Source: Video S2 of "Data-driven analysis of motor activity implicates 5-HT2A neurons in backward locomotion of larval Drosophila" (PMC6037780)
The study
The authors image calcium in the isolated central nervous system (CNS) of wandering third-instar larvae, which produces fictive motor activity without the body, and test automated classification of the activity using a pre-trained neural network and clustering.

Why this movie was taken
To try the method when all neurons, not just a few motoneurons, express the calcium indicator GCaMP6f (elav>GCaMP6f; signal rises with calcium). Untreated CNS, dorsal side up, spinning-disc confocal, 20x, 3 z planes, 180 ms per volume, played at 5.4x; clock 0 to 106 s. (a) Calcium movie, scale bar 100 µm. (b) Voxel-wise smoothed version; its colour scale is not given. (c) Top: normalised fluorescence rise per segment, T2 (thoracic, anterior) to A7 (abdominal, posterior), maximum of left and right, black 0 to white 1; the axis says "aCC MNs" although all neurons are labelled. Bottom: assigned label: AT anterior burst (purple), BW backward wave (red), FW forward wave (blue), PT posterior burst (green), QS quiescent (grey), UL unlabelled (white). Time axis -9 to +9 s. Orientation in a and b is not labelled; the tapered right end is probably posterior.

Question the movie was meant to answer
Where and when does activity change along the CNS, and how do the assigned labels compare with it?

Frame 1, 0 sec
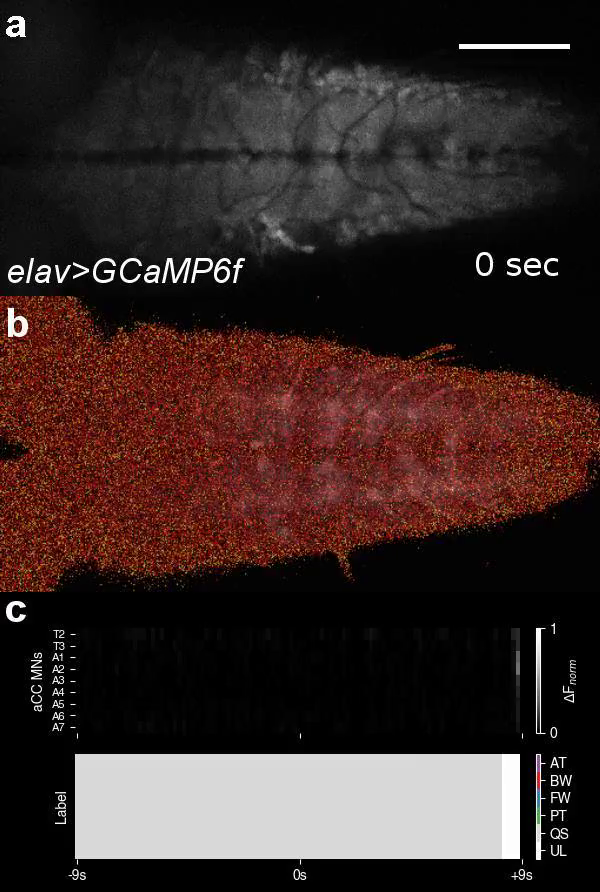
The ventral nerve cord is resting between bouts of fictive motor activity. In this isolated larval CNS, each segment holds paired left and right circuits of interneurons and motoneurons, with cell bodies in an outer cortex around a synaptic neuropil. In the intact larva, these circuits drive body-wall muscles: forward crawling runs as a wave from posterior to anterior segments, backward crawling the reverse. Isolated cords are known to generate similar sequences without sensory feedback, so central circuits suffice. Because elav drives GCaMP6f in all neurons, each segment's trace pools motoneurons and interneurons, despite the "aCC MNs" axis. The test is whether labels built for motoneuron patterns still fit this mixed signal.

At clock 0 the neuropil glows dimly on both sides of the midline, crossed by dark branches that are probably tracheae. This resting glow also depends on indicator level and depth, so it is not itself evidence of firing. The smoothed map shows voxel-scale speckle with no coherent active region, and all segment traces stay near zero, matching the quiescent label. The trace extends 9 s ahead, and at its far edge activity begins to rise, strongest around A1–A2, where the label has already become unlabelled; its direction cannot yet be read.

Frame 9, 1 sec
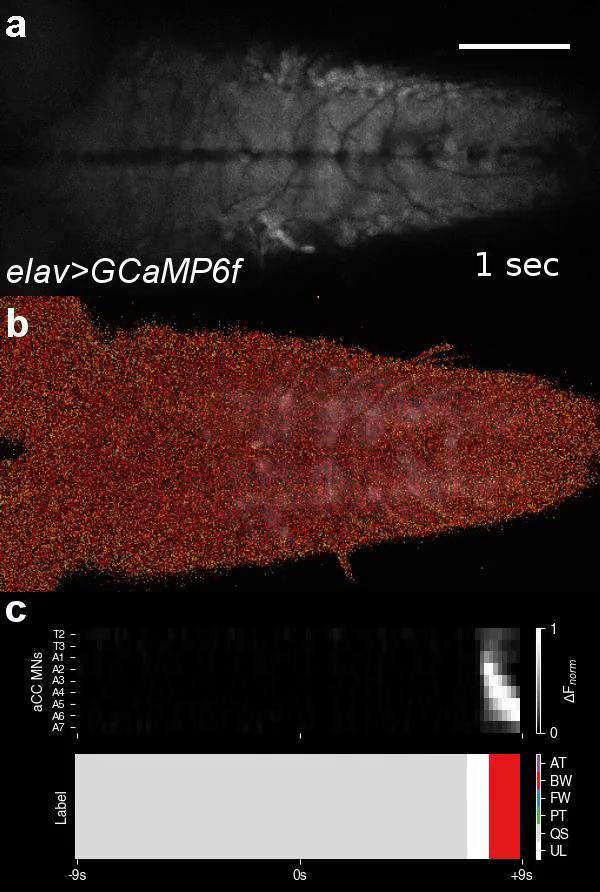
The cord itself is still quiescent at clock 1: the neuropil keeps its resting glow, the smoothed map remains incoherent speckle, and the trace at time zero is flat.

The look-ahead trace now settles the direction of the coming bout. About 7 to 8 s ahead, neurons around A2 become strongly active first, then A3 to A6 follow in order, taking roughly a second. This head-to-tail sequence fits the backward-wave label. A2 is already dim while A5–A6 are bright, so activity travels down the cord rather than simply spreading. Intersegmental excitation probably recruits each next segment while inhibition ends the previous one; the movie does not test this.

A weak rise across most segments accompanies the onset, perhaps from interneurons or descending fibres in the pan-neuronal signal, though scattered light could contribute. The onset stays unlabelled, and the backward label begins only as the diagonal develops.

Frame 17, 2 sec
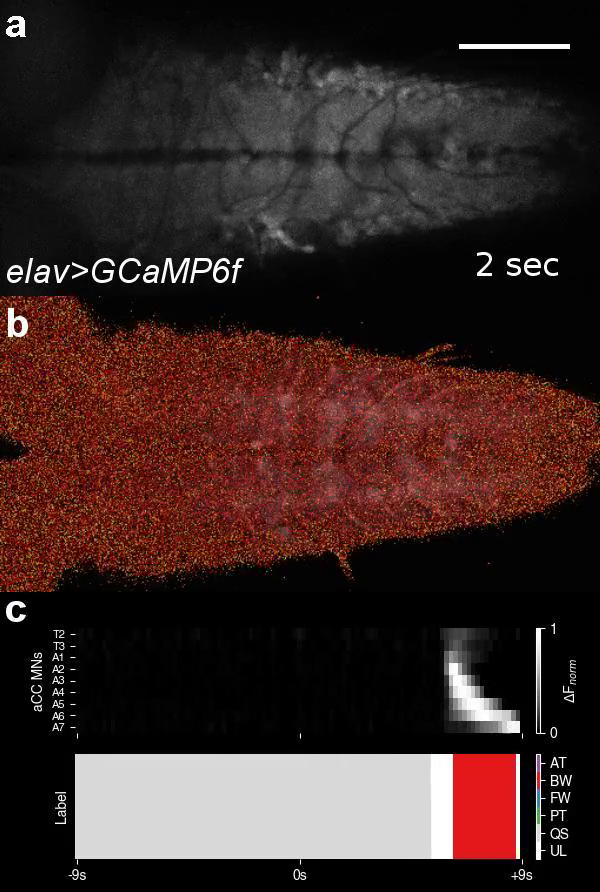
The cord is still at rest at clock 2, with a flat trace at time zero and no coherent change in the neuropil or the smoothed map. The backward wave should reach the present in about 6 s.

The look-ahead trace now follows that wave to the posterior end. Activity passes from A2 through A6 into A7 within roughly 2 s, so the circuits recruit the whole abdominal cord in order. A2 to A4 brighten only briefly, whereas A6 and A7 stay bright longer and A7 is still active at the edge. Terminal circuits may fire longer, perhaps because no segment behind them helps end the burst, but slow GCaMP6f decay and pooling of many neurons could also stretch the signal.

T2 keeps a faint signal after A1–A2 have dimmed, so some anterior neurons probably remain active during the wave. The backward label ends while A7 is still bright, giving way to unlabelled: a single active terminal segment apparently no longer looks enough like a wave to the classifier.

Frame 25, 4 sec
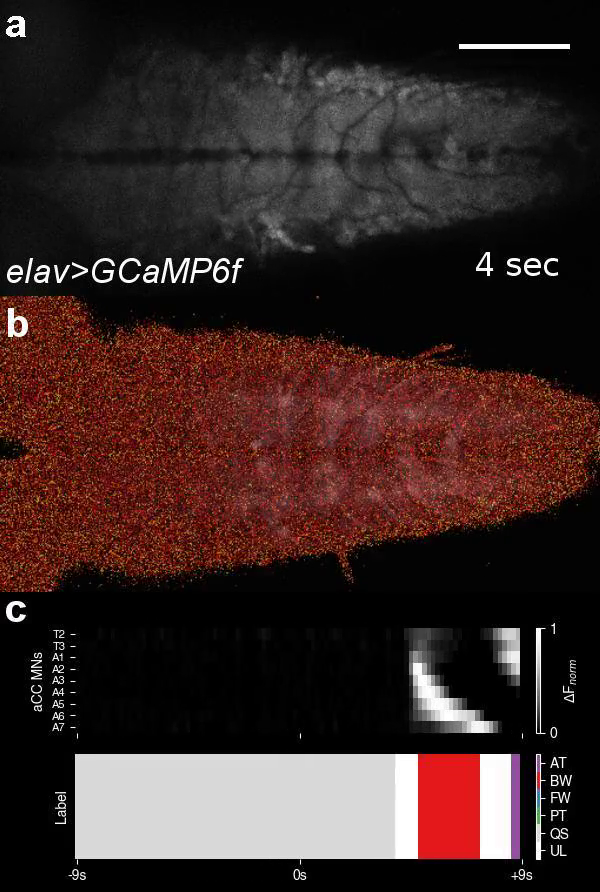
The cord stays quiescent at clock 4, with a flat trace at time zero and no coherent activity in the smoothed map. The wave front is about 4.4 s ahead.

The look-ahead trace now shows that the bout continues after the backward wave. As A7 fades, T2 through A2 become active again, with T2 slightly ahead and A3 just joining, while A4 to A6 stay dark. The anterior circuits had fallen silent for about a second, so they have been recruited anew; this is not persistence of their earlier weak signal. Its overlap with A7's decline may reflect release from inhibition or renewed descending drive; the trace cannot separate these.

The label passes from unlabelled to anterior burst once several anterior segments are bright together. In other isolated cords, anterior bursts are often left-right asymmetric (PMC4637366), but taking the maximum of both sides hides that here. Whether this burst becomes another backward wave is not yet visible.

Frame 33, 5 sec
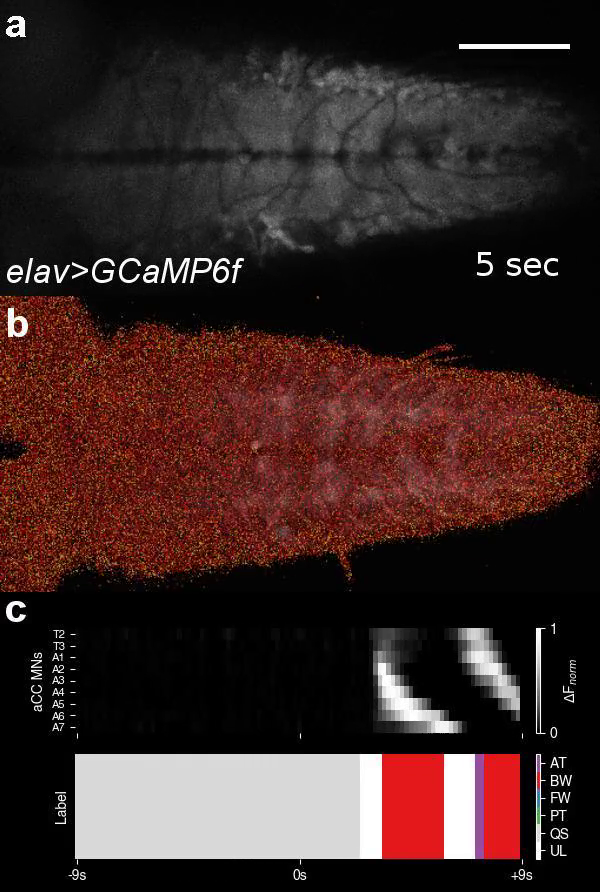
The cord is still quiescent at clock 5, with the first wave now about 3 s ahead, but the look-ahead trace shows that its circuits will repeat the backward programme. The anterior burst becomes a second wave: T2 peaks first, then T3 and each abdominal segment in turn, reaching A5 about 2 s later while T2 has already gone dark. The anterior activation is therefore the leading end of this wave.

The two waves start differently. The first became strong around A2 with only weak thoracic activity and ran quickly: its peak passed from A2 to A5 in about 0.7 s, with A1 to A4 beginning to rise almost together. The second recruits T2 strongly, then takes about 1.1 s over the same segments. A shared intersegmental chain may carry both, entered at different levels, but the first start also needs some drive that reaches several segments at once. The weak rise in posterior segments at the first onset does not recur, which makes scattered light a less likely cause and a bout-starting input more plausible.

The anterior-burst label lasts under half a second before switching to backward wave, so the classifier separates one continuous event into its start and its propagation.

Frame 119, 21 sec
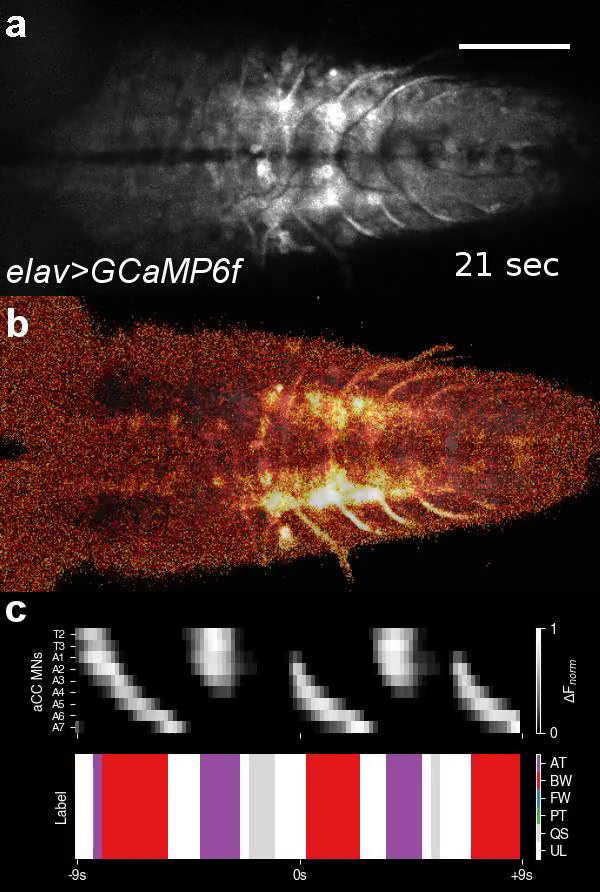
The cord has left rest and now alternates backward waves with bursts confined to anterior segments. The second wave began with one side of the upper abdomen firing harder before both sides joined, and ended with the tapered tip active as A7 peaked, which confirms that tip as posterior. At clock 17 the thoracic to upper abdominal neuropil fired almost together, mostly on the opposite side to that start, and activity faded around A4 without propagating: a true anterior burst, whose asymmetry is lost in the maximum trace. Beside the midline on the weaker side, a row of segmentally repeated cell bodies also lit up, perhaps motoneurons with crossing axons or commissural interneurons.

After a lull of about 2 s, broken only by faint nerve and cell-body signal on the side opposite the burst, both sides of A1 to A3 now activate together, starting a third wave without thoracic recruitment. Glowing lateral nerves suggest motor output as well as interneuron activity. The onset is unlabelled, turning backward within about 0.3 s. Ahead, another burst and another wave follow, so the circuits probably switch between unilateral and bilateral modes.

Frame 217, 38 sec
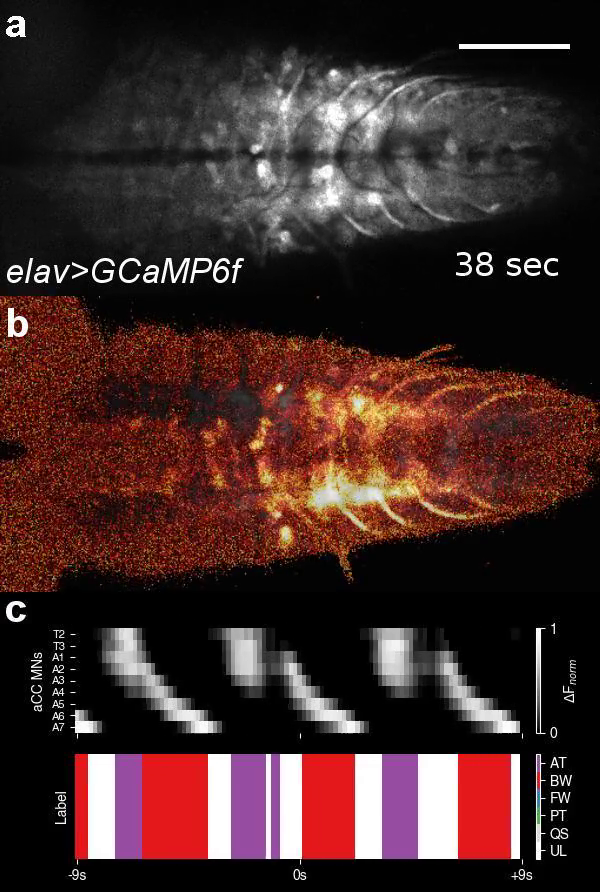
The cord keeps alternating backward waves with anterior bursts, but the two programmes are now more closely linked. The last two waves started about 5 to 6 s after the one before, the lull between burst and wave has shortened, and the quiescent label is absent from this window. The burst about 7 s ago differed from its neighbours: it began weakly on both sides, then fired on the side opposite to the bursts at clock 17 and 25, and ran straight into its wave as the other side joined.

The latest cycle returns to the first side. As a bilateral wave finished at the posterior tip, that side of the thoracic and upper abdominal cord fired together with its nerves. As it faded, midline cell bodies and then the other side's anterior neuropil and nerves lit weakly, before both sides of A1 to A3 launched the present wave. The faint A1–A2 bridge in the trace therefore includes opposite-side activity, hidden as such by the maximum. Crossed excitation or rebound from inhibition could help start the bilateral wave; neither is tested here.

The classifier breaks this transition into burst, a sliver of unlabelled, burst again, unlabelled, then backward wave. No forward wave or posterior burst appears in this window.

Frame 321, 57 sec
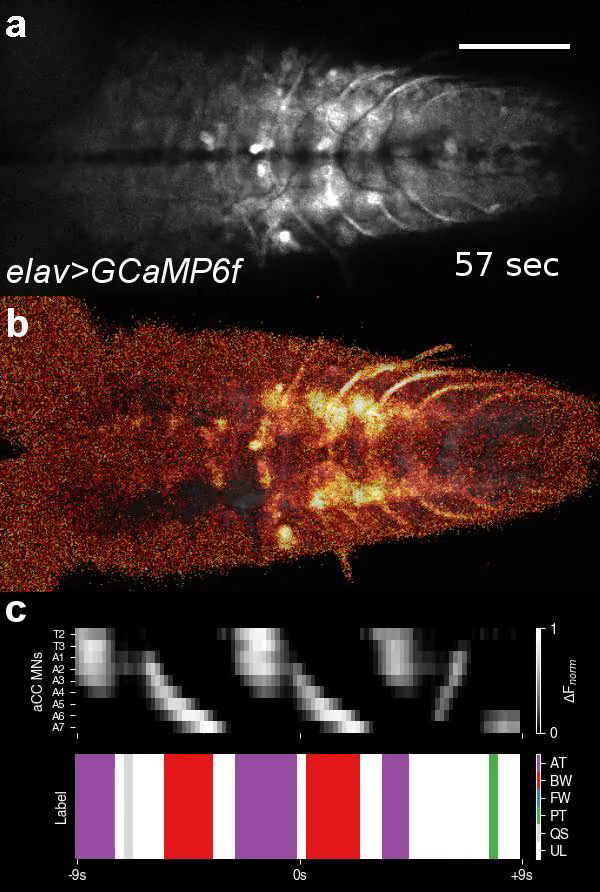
The cord still runs its burst-then-backward-wave cycle about every 6 s, but the look-ahead trace shows the programme about to break down. The last burst, with its nerves, fired as the previous wave left the tip, on the side opposite to the three bursts before it. Midline cell bodies on the far side outlasted it, then both sides of A1 to A3 launched the present wave almost without a lull, as after the clock 32 burst on the same side. The nerves opposite the burst are now brighter, which fits the crossed excitation or rebound suggested earlier, without proving it. Bursts on the other side were followed by a short lull, so the hand-over may differ between sides.

After the next burst, in the slot where a backward wave is due, A6 activates first and a thin band climbs to A1, faintly T3, in roughly a second: a forward sequence, faster than backward waves and without A7. A6 and A7 then fire together. Drive has probably shifted to posterior circuits.

The classifier leaves the forward sequence unlabelled, perhaps because it is brief and incomplete, and calls only a sliver of the A6–A7 activity posterior burst. It also marks quiescence during a faint A1–A2 signal about 7 s ago.

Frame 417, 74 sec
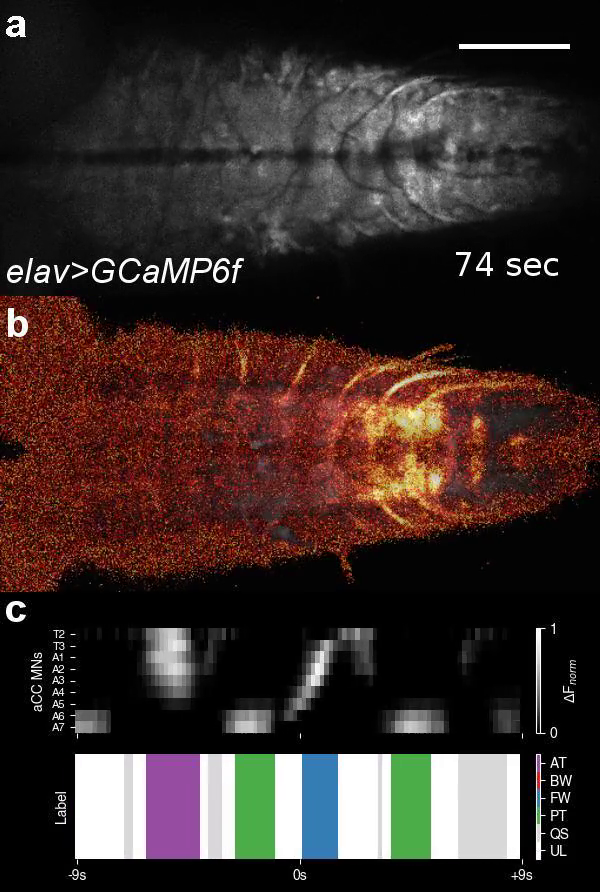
The cord has replaced its repeated backward waves with posterior bursts and forward waves. The short forward sequence at clock 63 to 64 began on both sides of A6, but its anterior part was stronger on the side that had not just burst, so the recently active side was perhaps still less excitable. A6 and A7 fired at clock 65 to 67. At clock 69, one side of the thoracic and upper abdominal cord burst with its nerves, then midline cell bodies and the other side's anterior neuropil lit weakly. No backward wave followed, so this hand-over cannot be sufficient to start one. Instead, A6 and A7 fired together on both sides at clock 72 and fell silent.

About half a second later, a bilateral forward wave set off from A6, now at mid-abdomen, with a midline spot trailing it. The look-ahead trace carries it to the thorax in under 2 s. The posterior burst may prime this wave, but the gap argues against continuous spread. Some anterior nerves on one side already glow ahead of the neuropil front, perhaps early motor or modulatory axons.

The classifier now recognises this fuller wave as forward and the burst as posterior, but still calls weak opposite-side activity quiescent.

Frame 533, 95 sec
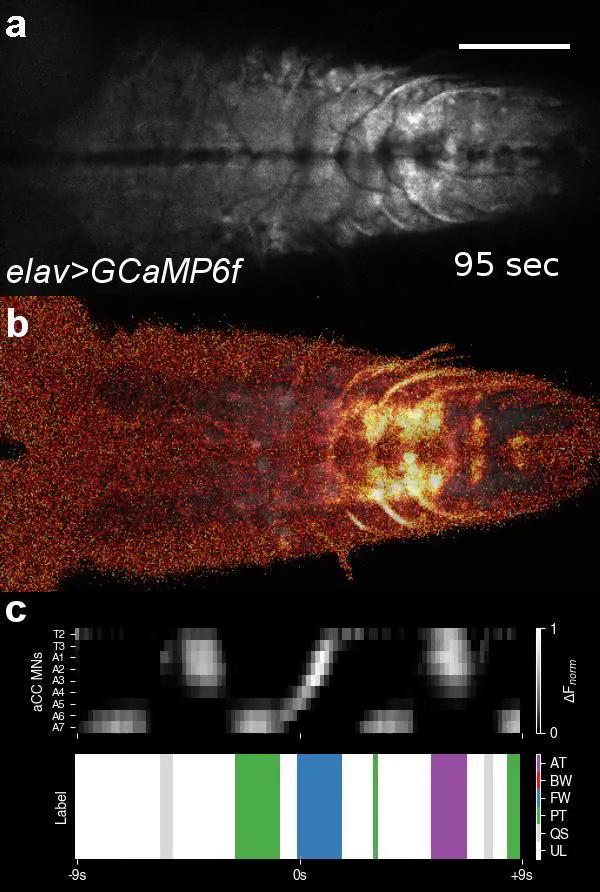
The cord has settled into a slower forward programme. Forward waves start near clock 74, 84 and 95, about every 10 s against 5 to 7 s for most backward waves, and none of the backward waves returns here. A6 and A7 fire twice per cycle, once after each wave and again just before the next. The anterior event between them varies. After the first wave, one side of the thorax and upper abdomen burst at clock 77, and only a weak two-sided signal came at clock 81, yet a full wave followed. In the latest cycle, after brief activity on both sides of A1, the same side burst with its nerves at clock 91. The anterior burst thus survives the change of direction, so it is probably a shared element rather than a backward-wave trigger.

The A6–A7 burst now fades almost directly into the wave, so it may help start it. One anterior nerve is already brightening faintly ahead of this front, as in the first wave.

The classifier catches the waves but leaves the clock 77 and 91 anterior bursts unlabelled, perhaps because they were weak in the trace or in T2. It labels the posterior bursts inconsistently, calling most of the clock 83 one quiescent.

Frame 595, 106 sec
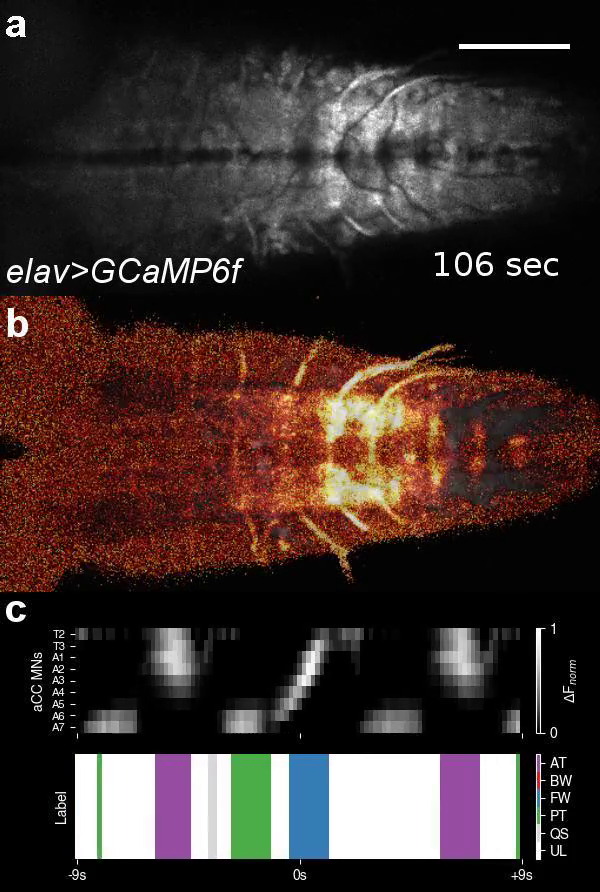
The cord has completed another full forward cycle, the third at about 10 to 11 s. A6 and A7 fired after the wave, then one side of the thorax and upper abdomen burst with its nerves at clock 101, this time the side opposite to the clock 91 burst. Lateral cells on that side and midline cell bodies outlasted the burst, and the other side's anterior neuropil then lit weakly. A6 and A7 burst on both sides at clock 104, almost faded, and the present bilateral wave followed. Neuropil that has just fired looks darker than its surroundings in the smoothed map, but in the calcium movie it returns close to its level before the event, so this darkening is weak evidence for post-burst inhibition.

Anterior nerves on both sides glow ahead of the front, now near A3. In the forward waves these nerves brighten roughly 0.1 to 0.4 s before the neuropil beside them, so some anterior motor axons are probably active early in each wave. A small lead is also seen at several nerves in backward waves, so it need not be a signal specific to forward waves.

The classifier catches wave, anterior burst and pre-wave posterior burst, but mostly misses the dimmer post-wave one and calls opposite-side activity quiescent.

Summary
The ventral nerve cord generates crawling-like activity without a body, as paired segmental circuits activate in sequence along it. It rested until nearly clock 9, then produced nine backward waves, mostly every 5 to 7 s, each ending at A7. The first two followed in succession; from clock 17, anterior bursts, largely one-sided, alternated with bilateral waves. Most later waves began in A1–A3, just after weak activity opposite the burst; two, at clock 32 and 57, ran straight out of a burst. The last backward wave began near clock 57. At clock 63 to 64 an incomplete forward sequence took the next wave's place, and A6–A7 bursts appeared. Full forward waves then started near clock 74, 84, 95 and 106, each just after an A6–A7 burst, and no backward wave returned. Forward peaks passed between A6 and A2 in about 1.1 s, against typically 1.6 s for backward ones, yet forward waves recurred more slowly, so cycle length is not set by propagation time alone. Other isolated cords also repeat forward waves more slowly (about 8 s against 6 s, PMC4637366). Intersegmental excitation and inhibition probably shape these sequences, but the movie does not test this.

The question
Partly answered. The activity is clear: waves travel from anterior to posterior (clock 4, 21), later from posterior to anterior (74, 106), with separate anterior and posterior bursts. The labels capture these main patterns: all nine backward waves and four full forward waves are recognised. They fail at weak, brief or transitional activity. Wave onsets are often unlabelled, the first forward sequence and the one-sided bursts at clock 77 and 91 are missed, posterior bursts are labelled inconsistently, the one at clock 83 mostly as quiescent, and weak opposite-side activity is called quiescent (74, 106). Taking the maximum of left and right hides asymmetry. So the method transfers usefully to pan-neuronal signal, but with no human-scored labels or motoneuron-only recording of this cord, its accuracy cannot be measured.

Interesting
First, the cord switched direction once, for the rest of the recording, around clock 60 to 65. Competing forward and backward circuits may have changed dominance, or the preparation may have drifted or responded to imaging light. The switch is certain, its cause unknown. Longer recordings at different light levels, and activating or silencing the larval MDN neurons, which drive backward and block forward crawling (PMC6097840), would help separate these.

Second, one-sided anterior bursts persist across the switch and change sides. Before it, the two bursts at clock 32 and 56 were on one side and ran straight into a wave, while those at clock 17, 25, 36, 43 and 49 were on the other and were followed by a lull. After it, bursts on either side led to no backward wave, and at clock 81 only a weak two-sided signal preceded a full forward wave. They may be a semi-independent module rather than a wave trigger. I am moderately confident; the side difference rests on few events in one cord. Silencing anterior circuits on one side would show whether waves and their timing survive.

Third, midline cell bodies on the side opposite a burst outlast it before that side's neuropil lights weakly. They may carry crossed signals, or simply have slower calcium decay. Confidence is low. Identify them with sparse driver lines, record their voltage, then silence them and measure the hand-over.

